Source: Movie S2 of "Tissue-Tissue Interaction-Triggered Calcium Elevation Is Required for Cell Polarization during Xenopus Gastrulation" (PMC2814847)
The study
The authors culture pieces of Xenopus laevis embryonic tissue (animal caps cut out at stage 9) side by side on fibronectin-coated glass and image calcium inside the cells. They ask how a neighbouring tissue affects calcium and cell polarity in chordamesoderm, which is made here by injecting embryos with nodal mRNA (150 pg in the standard assay).

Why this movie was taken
It is the same-tissue pairing, to be compared with pairings of two different tissues. Both explants are chordamesoderm. Right explant: cell membranes red (membrane-RFP), and the cells also carry the calcium sensor G-CaMP 4.1 (green, brighter when calcium rises). Left explant: marked in green, which identifies the tissue; the caption does not say that it carries the sensor. The explants are mounted with a narrow gap between them so that the time of attachment can be seen. Live fluorescence time-lapse; the paper gives 40 s between frames for this type of assay, but not for this movie specifically. No clock or scale bar is visible.

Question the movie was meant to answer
Does calcium change in the cells of the right explant when its neighbour is the same tissue, and if so where, when and how often?

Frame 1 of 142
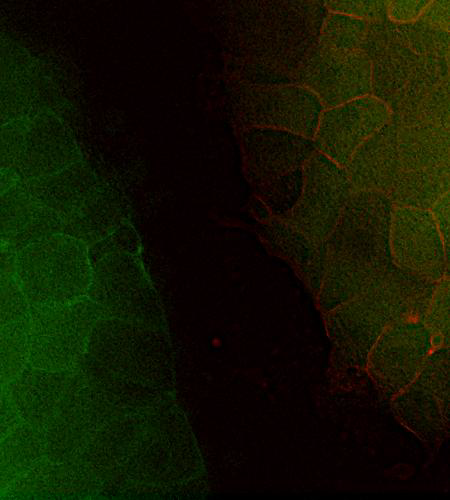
Two pieces of chordamesoderm, the tissue that normally forms the notochord, face each other across a strip of bare fibronectin. Nodal has turned these animal cap cells, which would otherwise become ectoderm, into mesoderm; they adhere to one another through cadherins and crawl on fibronectin through integrins. In the embryo such cells polarise and intercalate to lengthen the body axis, and contact with other tissues may help orient them. Here the neighbour is the same tissue, so the movie tests whether contact with its own kind is enough to raise calcium. Calcium could enter from outside or be released from the ER; G-CaMP would report the rise but not its source.

The explants have not yet attached. The gap is open along the whole facing margin, and membrane-RFP outlines large, closely joined polygonal cells in the sensor-carrying explant, one of whose edge cells extends a thin process onto the free substrate. G-CaMP is dim in these cells and none stands out as flashing, which suggests resting calcium, though a single frame cannot exclude brief transients. The stronger signal deeper in the explant probably reflects thicker tissue or uneven expression. In the neighbour, the signal identifies the tissue and outlines its cells, so I won't read it as calcium.

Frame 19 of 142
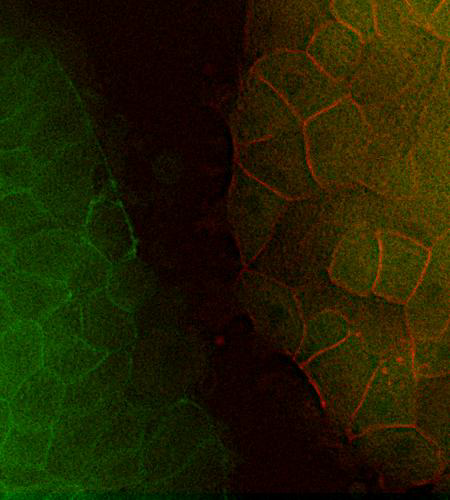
Both chordamesoderm pieces are spreading over the fibronectin toward each other, but they have not yet met. The strip between them has narrowed most in its lower half, where faintly labelled, rounded cells of the neighbour push forward and the sensor-carrying margin advances to face them. Cells several rows back shift in the same direction as the edge, keeping most of their junctions, so the sheet moves as a unit. Integrin-based traction at the margin, transmitted through cadherin junctions, probably drives this.

More membrane outlines come into view as the tissue spreads and probably flattens. Behind the margin, one bright cell bulges sideways and a straight boundary then separates the bulge from the rest. This could be a division, or a deeper cell rising into the focal plane.

G-CaMP shows no clear flash. The brighter cells were already brighter at the start, so spreading and proximity alone have not produced a visible calcium response, although brief transients could be missed.

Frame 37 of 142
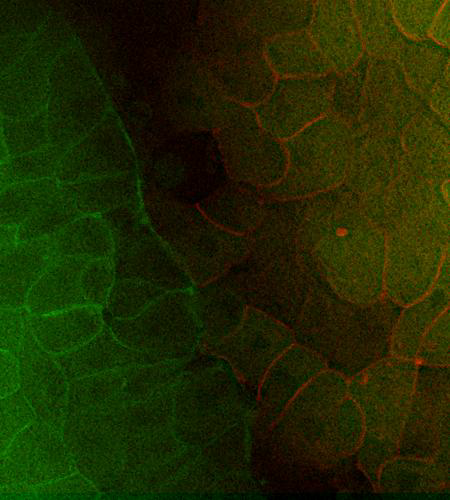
The two chordamesoderm explants have now attached. Their margins met mid-way along the gap in the second half of this interval, leaving an enclosed patch of bare fibronectin just above the contact and open substrate at the top. The sensor-carrying margin did much of the closing and did not advance evenly: a few edge cells flattened, with their nuclei showing as dark discs that exclude G-CaMP, and moved ahead as broad, faint sheets, probably lamellipodia pulling on integrins. The neighbour's edge also advanced but kept a smooth, continuous outline, perhaps under tension. The border between the tissues remains traceable, so there is contact without obvious mixing.

G-CaMP shows no flash at the new contact or behind it. The bright pair of cells stays steadily bright beside dim neighbours, which fits uneven sensor expression better than a calcium transient. Early contact with the same tissue has therefore triggered no visible response yet, though dim sensor in the contacting cells could hide small rises.

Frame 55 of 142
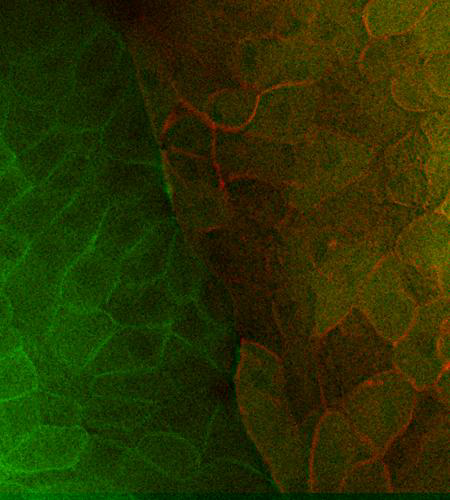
Calcium has risen for the first time, in three adjoining edge cells of the sensor-carrying piece, while the explants were still zipping together. At frame 41 G-CaMP rose by about two thirds in these cells, which face the last open part of the lower gap. It was near baseline one frame earlier and later, so the pulse lasted under about 80 s if the 40 s interval applies. The flash came about ten frames after the first contact higher up, yet the cells already touching the neighbour stayed dim. The closing of the gap may have triggered it, through stretch or a secreted signal, but one event could also be chance. A small cell behind the upper border brightened faintly at frame 44, too weakly to count.

The border is now almost continuous. The enclosed patch of bare fibronectin closed about halfway through the interval, as edge cells of the sensor-carrying piece spread into it, and the lower gap closed too. The tissues don't visibly mix. The middle of the border has shifted into the sensor-carrying side, so the neighbour may be pushing slightly harder there, and a lower edge cell has lengthened along the border. Broader contact has brought no further distinct flash.

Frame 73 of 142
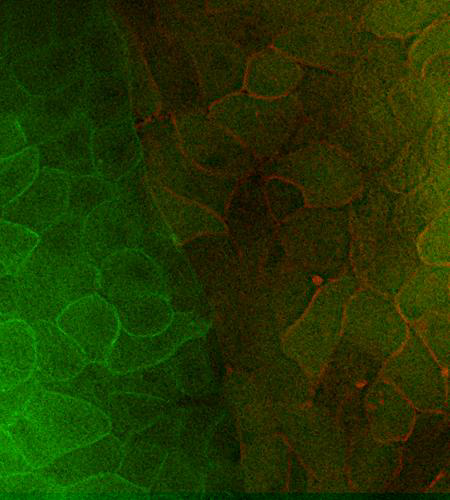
Calcium has risen in about a dozen joined sensor-carrying cells, far more than the three that flashed during attachment. At frame 66 G-CaMP more than doubled from the upper border to several rows back, while the neighbour and the lower cells stayed dim, so this is not a change in illumination. Frames 65 and 67 are at baseline, so the pulse lasted under about 80 s if the 40 s interval applies. The cells may be coupled, perhaps by IP3 or calcium passing through gap junctions, or share a secreted signal; the rise was too fast to show where it began. Some cells within and beside the group stayed dark, perhaps with little sensor. The flash comes over 30 frames after first contact and includes cells several rows back, so touching the neighbour need not be its trigger.

The border is now moving back toward the neighbour along most of its length, clearly at the bottom. This reverses the inward shift I attributed to the neighbour pushing harder, so the balance of force along it fluctuates. Edge cells near the bottom probably gain ground by spreading, since their outlines fade and the cells behind them shift less. Behind the border the neighbour's slanted outlines give way to rounder ones, and one cell tapers to a tip at the interface, but the tissues do not visibly mix.

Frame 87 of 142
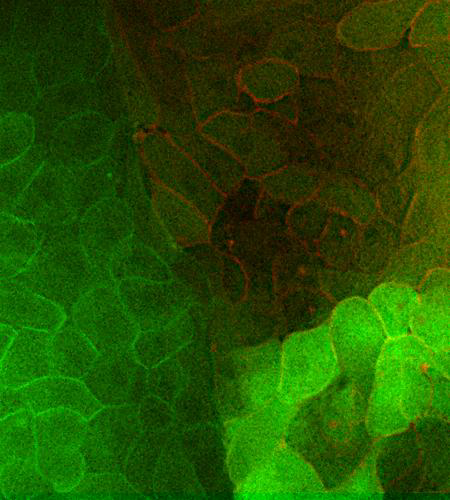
Calcium has risen again, now in a connected group of about ten sensor-carrying cells along the lower border, in a part of the tissue that stayed dim in the upper flash. G-CaMP was at baseline one frame ago and is now nearly three times brighter, from the border to several rows back. The neighbour and the sensor-carrying cells along the upper border stay dim, so this is not a change in illumination. No other flash occurred in this interval.

The shared timing again suggests that the cells are coupled, and the rise was again too fast to show where it began. The response stops sharply at cell outlines, and some enclosed or adjoining cells remain much dimmer, through weaker coupling or less sensor. The group covers the stretch where three edge cells flashed during attachment, although the tissue has moved since and I can't say whether those cells are responding again.

Because most of these cells looked dim before, their quiet reflected low calcium rather than a lack of sensor. Different regions of the explant thus fire separately, over 50 frames after first contact, so contact need not be the trigger. Calcium transients are also known in Xenopus axial mesoderm at the gastrula stage (PMC5799360).

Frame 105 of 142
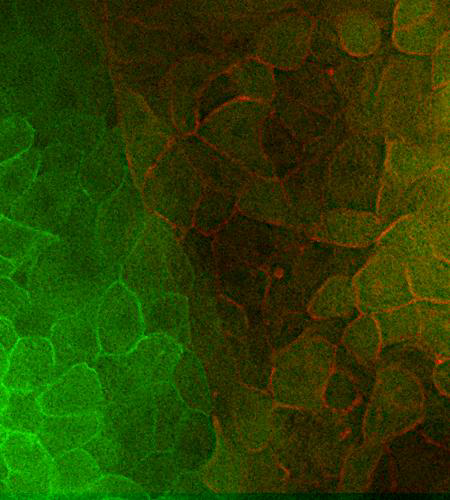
Calcium has risen and fallen again in the upper group of sensor-carrying cells. The lower flash was over within one frame. Two frames later, at frame 90, about ten cells along the upper border and a few rows behind it more than doubled in G-CaMP, and these were dim again by frame 91. Each pulse therefore lasted under about 80 s if the 40 s interval applies, as expected when pumps return calcium to the ER or outside the cell.

Much of this group also flashed at frame 66, including an outlined oval cell and the pointed cell next to it, so the same cells can fire again after about 16 minutes. A wave could have passed from the lower group to the upper one, but no front is visible at frames 88 and 89 and the cells between stay dark, perhaps from low sensor, so two independent bursts fit too. At frame 100 one cell deep in the explant brightens by about a quarter for a single frame. Together this suggests sporadic pulses rather than a sustained contact response.

The tissues still don't mix. An upper edge cell has widened along the border as a membrane junction moved inward. In the lower flash area, smaller, rounder outlines appear, through division or rearrangement; a link to calcium is unproven.

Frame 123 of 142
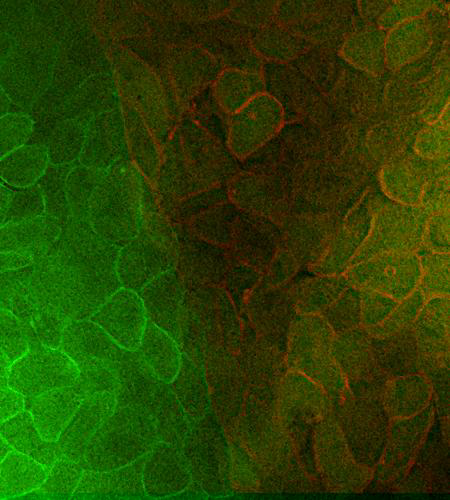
Calcium has risen again in a single sensor-carrying cell far behind the upper border, probably the same cell that brightened at frame 100. G-CaMP rises by well over half in this cell at frame 117 but is near baseline one frame before and after, so the pulse lasted under about 80 s if the 40 s interval applies. Its neighbours stay dim, so the signal did not visibly spread, unlike the group flashes; perhaps coupling was weak or the rise small. Isolated flashes so far from the contact favour sporadic activity within the tissue over a response to the neighbour.

In the other explant, a cell rounds up into an oval and by frame 114 is replaced by two round cells, which then become more angular: a division, with the daughters repacking. Proliferation thus continues during attachment.

The neighbour has regained ground at the bottom, leaving a straighter, oblique border with no visible mixing. Sensor-carrying cells along its upper part now lie stretched parallel to it, probably under tension. Behind them, the pointed cell that joined the upper flash has compacted into a rounder shape without a visible flash.

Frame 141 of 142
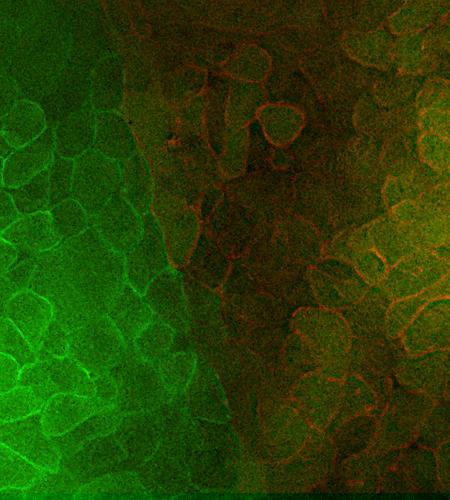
Cell division is the main activity now, and calcium is quiet again. Behind the upper border, the larger of two strongly outlined sensor-carrying cells furrows at frame 125 and is replaced by two smaller cells by frame 126; one stays round while the other lengthens. The compaction I noted before was therefore probably mitotic rounding. This cell had joined the upper calcium flash at frame 90, but some 35 frames separate the two, so a link is unproven. Lower down, another sensor-carrying cell rounds up and then shows an oblique partition by frame 138, and an oval neighbour cell near the border gives way to two smaller ones by frame 140, both probably divisions. The rounded cell's modestly stronger G-CaMP may simply reflect its greater thickness.

Along the upper border, a sensor-carrying cell tapers to a point wedged between the tissues, yet the interface barely moves and the tissues do not mix.

No distinct flash appears in any frame of this interval. The visible record is thus four group flashes, at frames 41, 66, 87 and 90, and two single-cell flashes, at frames 100 and 117. Only the small first one fell during attachment, so same-tissue contact is accompanied by sparse, apparently sporadic calcium activity.

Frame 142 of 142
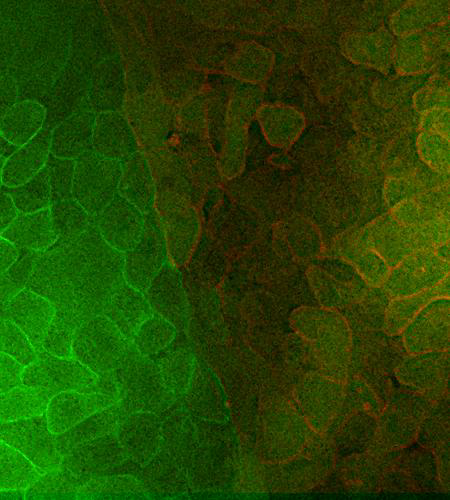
The tissue ends the movie with calcium at rest: no sensor-carrying cell brightens in G-CaMP over this last frame, either at the border or deeper. The interface keeps its oblique course, the wedge-shaped edge cell still tapers between the tissues, and the explants remain unmixed. In the neighbour, some junctions a few rows behind the border look sharper or differently placed, and a small round outline becomes more angular. That could be continued repacking, but in one frame a slight change in the focal plane would look the same.

For the question asked, calcium in the sensor-carrying explant does change, but only six times distinctly. Three edge cells flashed while the lower gap was closing, three larger groups reaching the border flashed later, and single cells far from the contact flashed twice. Joining its own kind thus gave one small response at the closing margin and no sustained one. Sporadic activity within the tissue fits best, though an influence of contact on the first or later flashes cannot be excluded without an explant cultured alone.

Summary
Chordamesoderm cells crawl on fibronectin through integrins and stay joined through cadherins, so each explant spreads as a sheet. Times assume 40 s per frame. Both sheets advanced across the gap, the sensor-carrying one partly by flattening edge cells, and first touched at about frames 31–33 (20–21 min). The last enclosed patch of bare substrate closed near frame 46 (30 min). The border then shifted back and forth, probably as crawling forces and tension fluctuated, without visible mixing.

G-CaMP showed no distinct flash before or at first touch. Three edge cells flashed at frame 41 (27 min), while the lower gap was closing. Larger groups of about ten or a dozen cells followed: along the upper border at frame 66 (43 min), the lower border at frame 87 (57 min) and the upper border again at frame 90 (59 min). Single cells far from the border flashed at frames 100 (66 min, weak) and 117 (77 min), probably the same cell twice. Each pulse filled only one frame, so it lasted under about 80 s, probably ended by pumps clearing calcium. Cells also rounded up and divided late on, and calcium was quiet at the end (94 min).

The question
Yes, calcium changes in the sensor-carrying explant, but rarely: six distinct flashes in 142 frames. Four were group flashes at or reaching the border (frames 41, 66, 87, 90) and two were single cells deep in the tissue (frames 100, 117). Only the small flash at frame 41 fell during attachment, about ten frames after first touch, and it faced gap that was still open. Contact with the same tissue therefore gave at most a small local response and no sustained one; sporadic activity fits best.

The companion recording against ectoderm is much busier, with flashes in 20 of 160 frames by the same criterion and the earliest at frame 9, as the margins were meeting. That supports a difference between pairings, but it is one movie of each, and sensor level may differ. The count here is a minimum, because pulses between frames or in dim cells could be missed. A delayed effect of contact cannot be excluded without an explant alone.

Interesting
1. Cells of the upper group flashed together twice, at frames 66 and 90, about 16 min apart, and each group flash skipped some enclosed or adjoining cells. Calcium or IP3 may spread through gap junctions, with the dim cells poorly coupled or low in sensor. I am confident of the pattern, not the mechanism. Gap-junction blockers, faster imaging and a co-expressed reference dye would test it.

2. The border stayed smooth and unmixed to frame 142, although both tissues are chordamesoderm, and late edge cells lay stretched along it (frame 123). In earlier work, cells lined up perpendicular to the border when paired with a different tissue and lost this as the pairing became more alike (PMC2223072). Border tension or cohesive sheets may limit mixing, or there was too little time. I am confident of the lack of mixing, unsure of the cause. Laser cuts, myosin inhibition and longer imaging would help.

3. One cell that joined the upper flash at frame 90 divided at frames 125–126, and smaller, rounder outlines appeared where the lower group had flashed. Calcium could promote rounding or division, but coincidence is quite possible and my confidence is low. Tracking flashing and silent cells with a nuclear marker, with and without calcium buffering, would test this.

